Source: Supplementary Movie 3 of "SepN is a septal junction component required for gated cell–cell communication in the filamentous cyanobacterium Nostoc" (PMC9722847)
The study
Nostoc sp. PCC 7120 grows as chains of cells joined by septal junctions, protein tubes that cross the wall between neighbouring cells. The authors study the septal protein SepN, using mutants, dye-exchange measurements, cryo-electron tomography and stress tests.

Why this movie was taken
It belongs to a set of three UV-stress movies (wild type, a fraD deletion mutant and a sepN mutant); this one is the sepN mutant, whose gene is interrupted by a resistance cassette. Cultures received UV-C light for 5 min, were spotted on agar and then filmed. It is a single panel, with brightfield (grey) merged with fluorescence (red). Red is the natural autofluorescence of the photosynthetic pigments; no dye or tag is mentioned for it. The authors use it as a sign of living cells. One image per minute; the printed clock gives time after UV treatment, from 98 to 312 min. Scale bar 10 µm.

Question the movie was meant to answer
What happens to the cells of sepN mutant filaments after UV exposure, when, and how are any changes distributed along the filament?

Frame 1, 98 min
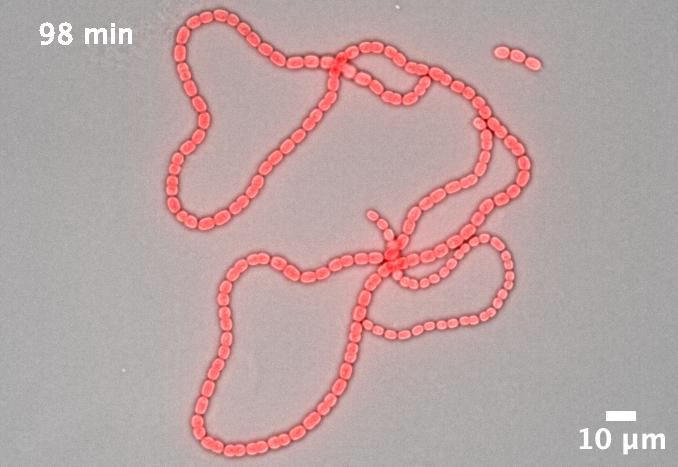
These Nostoc filaments are, 98 min after UV-C, still intact chains of pigmented cells: every cell I can resolve fluoresces, and I see no ghosts or emptied gaps. Each cell has its own cytoplasm and inner membrane, while the outer membrane runs continuously along the chain. Septal junctions cross the peptidoglycan between neighbours and normally let small molecules such as sugars and regulators diffuse from cell to cell. Earlier work showed that wild-type junctions close reversibly when the membrane potential collapses, which could isolate a dying cell before its neighbours leak through it. This mutant lacks functional SepN, so the film tests whether damage stays within single cells or involves their neighbours.

The autofluorescence comes from chlorophyll and phycobilisomes on the thylakoids, so it reports retained pigment; it does not prove that a cell is metabolically healthy. UV-C mainly makes pyrimidine dimers in DNA and can also harm photosystem II, so lethal injury may already be present but invisible. Many cells are pinched at the middle, caught in division, though one frame cannot show whether division is continuing. One filament has smaller cells, and a short fragment lies apart; whether UV caused that break is unknown. The brightest spots are where filaments cross and their signals add.

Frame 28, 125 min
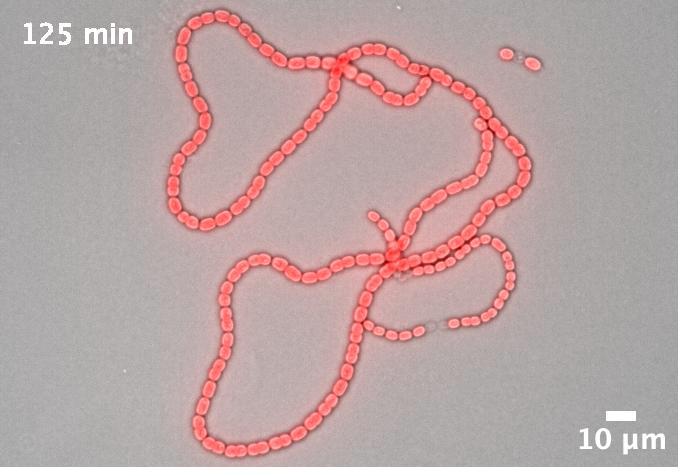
The first cells now lyse, and so far the losses are scattered: most chains stay whole. By 110 min, the middle cell of the three-cell detached fragment has lost its pigment fluorescence, leaving a faint remnant between two cells that still fluoresce at 125 min. In the small-celled filament, one cell has also emptied by 110 min and its neighbour by about 116 min, leaving pale ghosts. Such abrupt loss, with the cells alongside still bright, points to envelope rupture and escape of contents rather than bleaching; the ghosts are probably residual wall and outer membrane.

Near the crossing, the curved arm of this filament swings against the thicker chain between 116 and 118 min while its visible cells still fluoresce, and the cells at its base turn to ghosts only at 119–120 min. The movement came first, so the lysis seen here did not release it; perhaps turgor was already falling, or the filament had given way under the crossing.

The consecutive loss of two neighbours could mean damage passing through the septum, or two sister cells sharing similar UV injury. Surviving cells beside ghosts show that death has not simply swept along the filament, but they do not prove that junctions closed.

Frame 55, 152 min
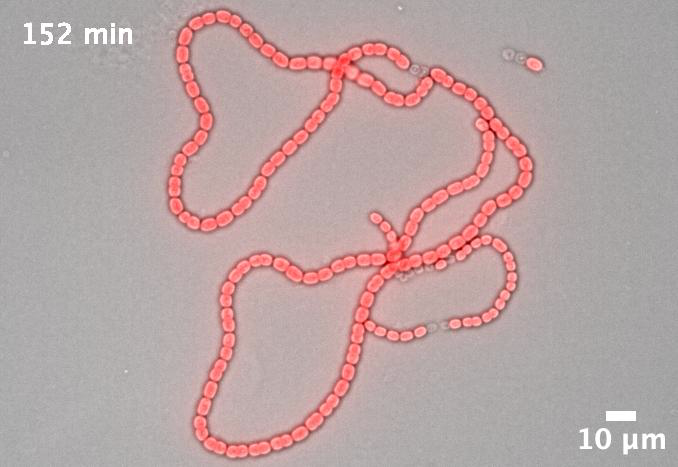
Lysis continues in small clusters, and it now breaks one of the thicker chains: two adjacent cells beside the upper loop, already compact at 125 min, are ghosts by 130 min while the cells flanking them keep their pigment to 152 min. In the detached fragment, the end cell next to the earlier ghost empties between 130 and 134 min, leaving one fluorescent cell. The small-celled filament is hit hardest. A cell lying against the thick chain pales from about 130 min, and by 152 min more cells have emptied toward the crossing, leaving a fluorescent cell stranded among ghosts.

Repeated loss of neighbours fits injury or leakage passing through junctions that fail to close, but sisters with similar damage would look the same. Against simple spread, the cells bordering the first two-cell gap still fluoresce more than 30 min later. Death is probably set partly by each cell's own UV injury and repair; retained pigment cannot show whether the survivors are sealed off.

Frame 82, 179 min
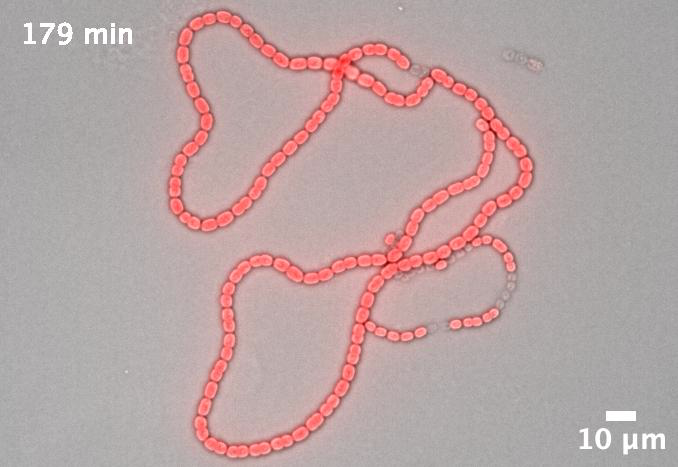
Lysis now passes along neighbours one after another: around the bend of the small-celled filament, four cells still fluoresce at 174 min, one has emptied at 175, the next by 177, and the two beyond it by 179 min, so death travels one way at about one cell per minute. It runs away from the older two-cell gap. Several pigmented cells lie between them, and those bordering the old gap have lasted over 60 min. This order fits leakage or depolarization passing through septa that fail to seal, with the spared side perhaps better isolated; shared injury among recently divided relatives remains possible, but it would have to be graded along the run.

The short arm at the crossing pales near its base by 155 min and folds over at 157; one of its two remaining pigmented cells then empties, leaving a single one beside ghosts. More cells against the thick chain also empty. The detached fragment's last cell starts to fade at about 169 min and has lost roughly three quarters of its signal by 179, some 60 min after its only direct neighbour, the middle cell, emptied. This loss is slower than that of the other end cell, suggesting slower leakage or pigment breakdown.

The thick chains lose no further cells in this interval, so the small-celled filament is failing earlier, perhaps through UV dose or physiological state.

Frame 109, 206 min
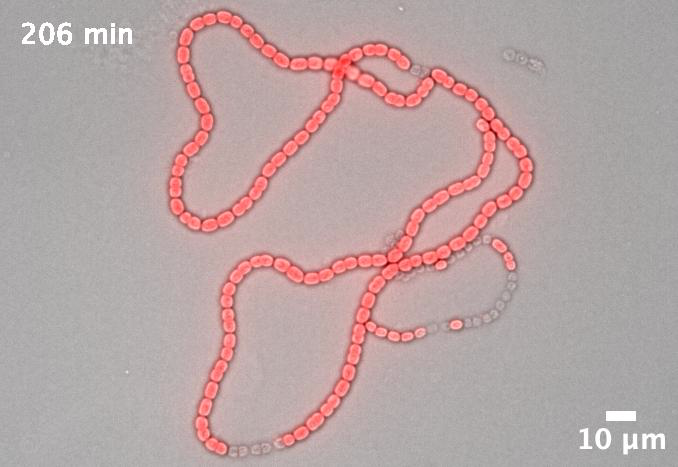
Lysis now reaches the thick lower chain: from 200–201 min a run of cells at its base starts to empty, and by 206 min about four are ghosts with a flanking cell paling. At 202 min a pigmented cell still sits among paler ones, so the run did not simply empty from one end. Thick filaments are therefore not resistant; in this stretch they lysed later.

In the small-celled filament, death starts again inside a pigmented stretch: two interior cells empty by 192 min, then the pair between them and the older bend ghosts pales by 197 and is lost by 202 min. The cell beside the original gap still fluoresces between ghosts, some 90 min after that gap formed, while the cell across the gap is only now fading. The short arm's last cell and two cells at the top of this same filament's curve also lyse.

Clustered losses are what poorly sealing septa would give, but the stranded survivor suggests that individual injury or some effective barrier also decides who dies.

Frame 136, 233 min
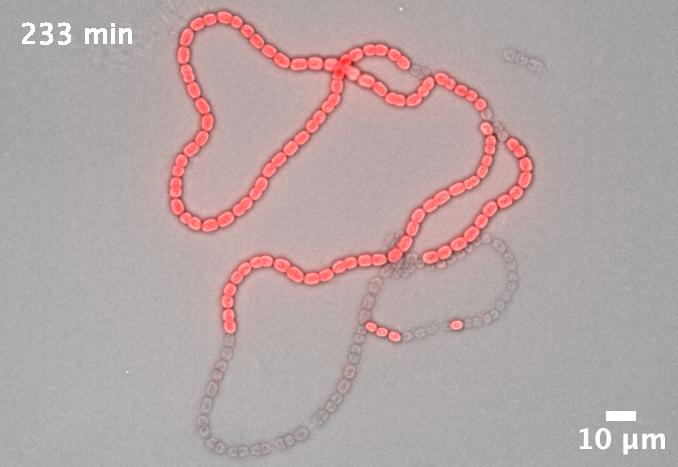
Lysis now becomes a collapse of the lower thick chain. The ghost run at its base lengthens both ways by 220 min, and a second focus opens beside the crossing at about 211 min. A pair midway up one arm then pales at 222, ahead of both fronts, and between 220 and 228 min nearly all the remaining cells of both arms empty. This is not a simple wave: at 224 min pigmented cells still sit between ghosts on one arm, and a paling cell on the other lies several pigmented cells ahead of the ghosts. Leakage or depolarization may spread through unsealed junctions, with each cell rupturing at its own threshold; shared UV injury remains possible.

Beside the crossing the chain also pulls apart: by 216 min a gap separates the new ghosts from the outer arm, whose cells there keep their pigment to 233 min. Losing the connection may have isolated that arm for now. Three small-filament cells, the end one lying against the ghosts, also keep their pigment, which argues against a toxin released by neighbours and favours a route, or a vulnerability, shared within a filament.

The collapse stops sharply on one arm between 228 and 233 min. The upper two-cell gap's neighbours survive after about 100 min, so sealing cannot be excluded everywhere. Another cluster lyses along the upper chain by 233 min.

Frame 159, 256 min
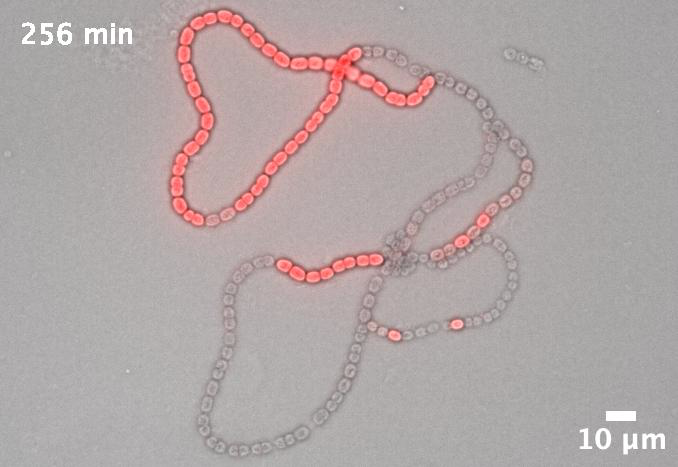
The mutant filaments now lyse in blocks. Beyond the old upper gap, about five cells pale by 237 min, one lagging mid-run. Along the inner arm, loss begins by about 240 min partway along, while its free end still fluoresces, and advances toward the lower crossing by 252 min, though one cell near the crossing outlasts cells on both sides. The upper arch empties by 248 min, so the cells bordering that gap had over 100 min of protection at most, not permanent sealing.

Death also stalls and restarts. The outer arm loses a few end cells by 244 min, holds until 252, then pales along most of its length by 256. The lower arm resumes at 244 min with its bend paling before the cells touching the old ghosts, and stops at an eight-cell block that stays pigmented between ghosts.

Leakage through unsealed septa could synchronize each run, with some septa acting as barriers; related cells sharing UV injury could also set these block edges. Two cells paling deep inside the intact large loop suggest an independent start. In the small filament, two of the three cells beside the lower arm fade together, leaving the third and one stranded cell farther along.

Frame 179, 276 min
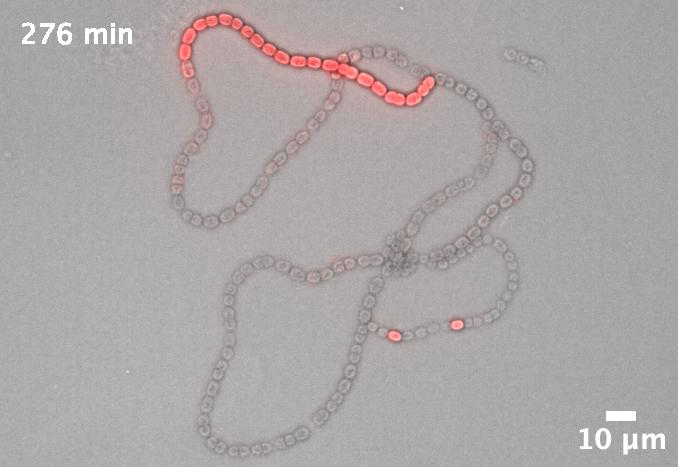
The large loop now collapses from more than one focus. The pair that paled at its lower bend are ghosts by 259 min, when a separate interior cell empties higher on the straight arm. By 263 min about ten cells between the foci have paled, with one brighter cell lagging, so the front did not simply creep outward from the first pair. On the opposite arm, loss pauses until about 266 min; at 269 min mid-arm cells pale ahead of a still-bright cell beside the ghosts, and most of the arm is lost by 273 min.

In a related Nostoc, dye refills a bleached cell through its septa at about 0.05 per second, that is, within tens of seconds (PMC11351039). These minute-scale bursts therefore suggest that unsealed junctions share a loss of solutes or membrane potential before each cell ruptures at its own threshold. Similar UV injury could mimic this.

The eight-cell block pales from both ends, so its boundaries only delayed death. Yet cells at the crossing stay pigmented against dying ones, favouring a route along the filament over contact. Two small-filament cells still persist among ghosts.

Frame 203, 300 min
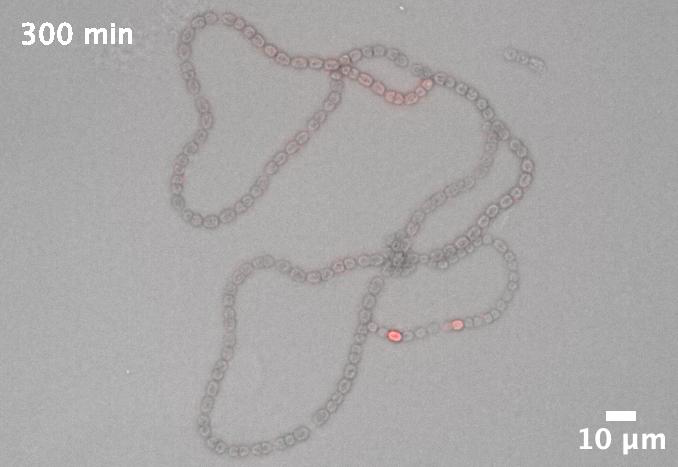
Death now sweeps along the last long pigmented run as a directional front. From the loop's already dying arm, about six cells pale by 284 min, and the seven leading to the crossing follow by 288, roughly one to two cells per minute. The front then slows, taking the pair at the crossing by about 292 min, and moves on again: the next cell pales at 294, its neighbour at 295 and most of the rest by 296, with one cell near the far end slightly ahead of its turn. The last cell, lying against old ghosts, outlasts them and pales by 300 min. Contact with ghosts therefore did not set the order.

This sequence is the clearest support so far for propagation through septa that do not seal, perhaps by loss of ions or membrane potential before each cell lyses. Similar UV injury alone would have to be graded along the run. The pause could reflect one tighter septum or a sturdier cell.

In the small-celled filament, one of two remaining cells dims from about 296 min, and weak signal appears in the old ghost beside it, which may be leaked pigment. Only the other remains bright, so isolation among ghosts can still outlast the collapse.

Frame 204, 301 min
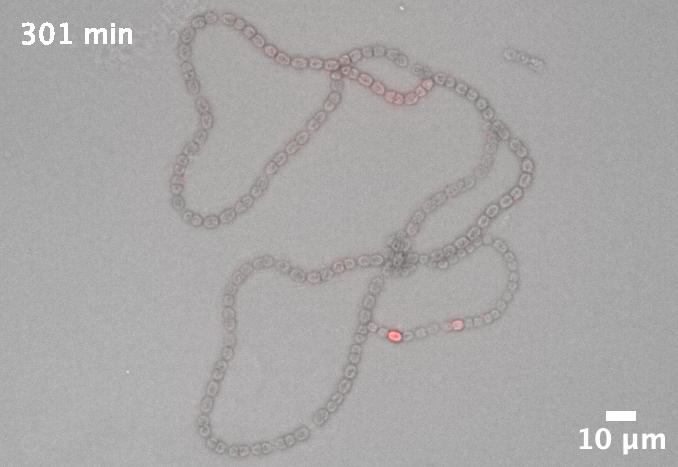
No new cell starts to lyse in this minute. The last run to die, at the upper crossing, keeps a weak residual pigment signal at 301 min, and ghosts elsewhere in the upper loop barely change. After the abrupt main loss, the remaining pigment therefore disperses or breaks down more slowly, so this faint signal should not be read as survival.

The dead cells also keep their outlines and, apart from a few small gaps, their places in the chains. Most of the wall and outer envelope probably persists after the contents leak out, meaning that death has emptied these filaments without generally breaking them into fragments.

In the small-celled filament, one cell still fluoresces strongly, while the other late cell goes on dying: it loses roughly 30% of its signal in this minute, to about 40% of its level before it began to fade, and the weak signal in the ghost beside it falls too. The unchanged bright cell rules out a drop in illumination. One bright cell among ghosts shows that collapse is not quite universal, but its pigment cannot tell us whether sealed septa, lighter UV injury or better repair has spared it so far.

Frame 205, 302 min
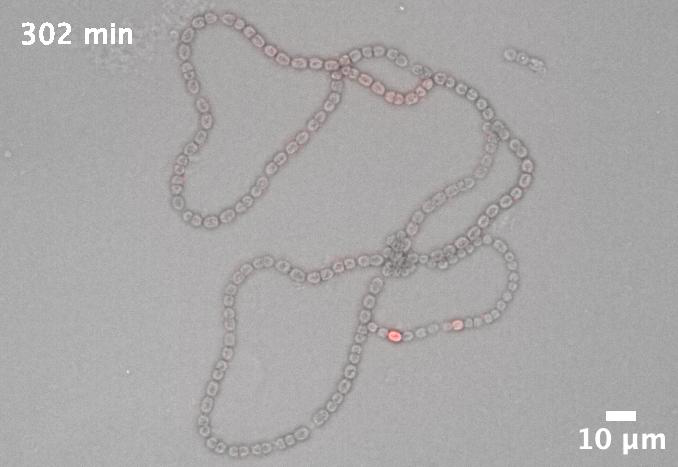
No cell visibly starts to lyse between 301 and 302 min, so the collapse along the thick filaments seems to have run its course, with almost no pigmented cells left to lose. The run that died last, at the upper crossing, still holds a weak pigment signal, whereas the ghosts of earlier deaths in the lower loop and the small-celled filament hold almost none. That difference fits a fast loss of most contents followed by slow clearance, probably as thylakoid fragments with their chlorophyll stay inside the wall while soluble phycobiliproteins escape; one merged fluorescence signal cannot separate these pigments.

In the small-celled filament, the bright cell keeps its strong fluorescence. The dying cell does not measurably change in this one minute, because a focus shift alters both cells equally, but since about 296 min it has lost more than half of its signal. Its decline is somewhat slower than in most chain cells, which fall from 80 to 30% of their signal in about 3 min, perhaps because it leaks more gradually.

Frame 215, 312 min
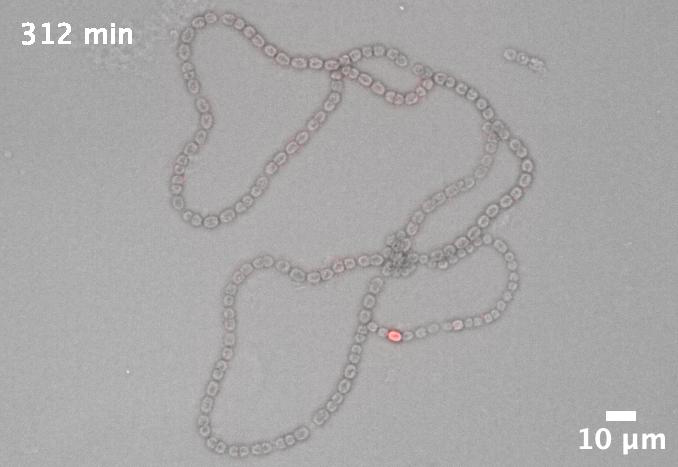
The second small-filament cell now finishes dying: its already weak pigment signal fades gradually and is almost gone by 312 min. The residue in the last run to die, at the upper crossing, declines by about half over the same ten minutes. That parallel suggests the cell had already lost its integrity and was clearing leftover pigment. Focus softens in between, but the fading holds when the sharp first and last views are compared.

One strongly fluorescent cell remains, still bright among ghosts. Sealed septa, milder injury or better repair could explain it, and its pigment does not prove viability.

The film therefore ends with nearly every mutant cell emptied, mostly in blocks of neighbours, while the chains largely keep their form. This fits unsealed junctions sharing a fatal loss, though related cells with similar UV injury remain an alternative. The companion wild-type film speaks against that alternative acting alone: there most cells keep their pigment to 311 min and the losses fall singly, as expected if SepN normally helps confine them. With one field per strain, the comparison is suggestive rather than proof.

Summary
Nostoc filaments are communal chains: each cell has its own cytoplasm and inner membrane, but septal junctions connect neighbours. In earlier work, wild-type junctions closed when membrane potential collapsed, which could isolate a dying cell. This movie follows sepN mutant filaments after UV-C.

At 98 min every resolvable cell retained pigment. From about 109 min, single cells and pairs emptied, leaving ghosts, first in the detached fragment and the small-celled filament. Between 175 and 179 min a run of four neighbours emptied in order, about one per minute. Large losses followed: most of the lower thick chain between 211 and 228 min, the upper arch and inner arm by 252, the large loop from 256 to 273, and the last long run from 278 to 300 min. By 312 min one strongly fluorescent cell remained, while the ghosts largely kept their chain form. Abrupt pigment loss with persisting outlines fits lysis, probably with leakage or depolarization shared through septa that fail to seal.

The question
The movie clearly answers what happens, when and where: nearly all cells lose their pigment and become ghosts between about 109 and 300 min, mostly in blocks of neighbours. The 98 and 179 min frames show intact chains, then scattered losses and short runs. The 256 min frame shows long ghost stretches beside pigmented blocks, and 300–312 min shows near-total loss. The pattern is multifocal, with pauses, laggards and directional runs.

The movie only partly addresses mechanism. Clustering fits junctions that do not close, but similar UV injury among related cells could contribute. The companion movies help. In the wild type, 37 of 61 detected cells still fluoresced at 311 min, and none of the 24 losses came within 3 min of a detected neighbour's. The fraD mutant, like this one, lost blocks of neighbours. That supports a role for the junctions in confining death, but it rests on one field per strain.

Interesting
One small-filament cell stays bright among ghosts to 312 min. It may have sealed septa, lighter injury or better repair. Even in unstressed wild-type cultures, many cells exchange no dye with their neighbours (58% in nitrate-grown cultures, PMC7845620), so isolation need not be a response to damage. Its pigment retention is certain, its viability unknown. Membrane-potential dye, photobleaching-recovery tests of dye exchange and regrowth after UV would separate these.

The last long run lost about 13 cells in order from 278 to 288 min, then slowed at the crossing before the rest followed, mostly in order, from 294 to 298 min. Dye crosses septa within tens of seconds in a related Nostoc (PMC11351039), so cell-by-cell failure thresholds, rather than diffusion, may set the pace. I am confident of the order, less of the cause. Ablating one cell by laser while imaging membrane potential would test this.

Filaments in contact often died at different times: pigmented cells touched ghosts of another chain. The outer arm also outlived the lower chain by about 30 min after pulling away from it beside the crossing. Both favour a route or vulnerability shared within a filament over a contact toxin, with moderate confidence. Adding lysate to unirradiated filaments, or mixing irradiated and unirradiated ones, would test it.

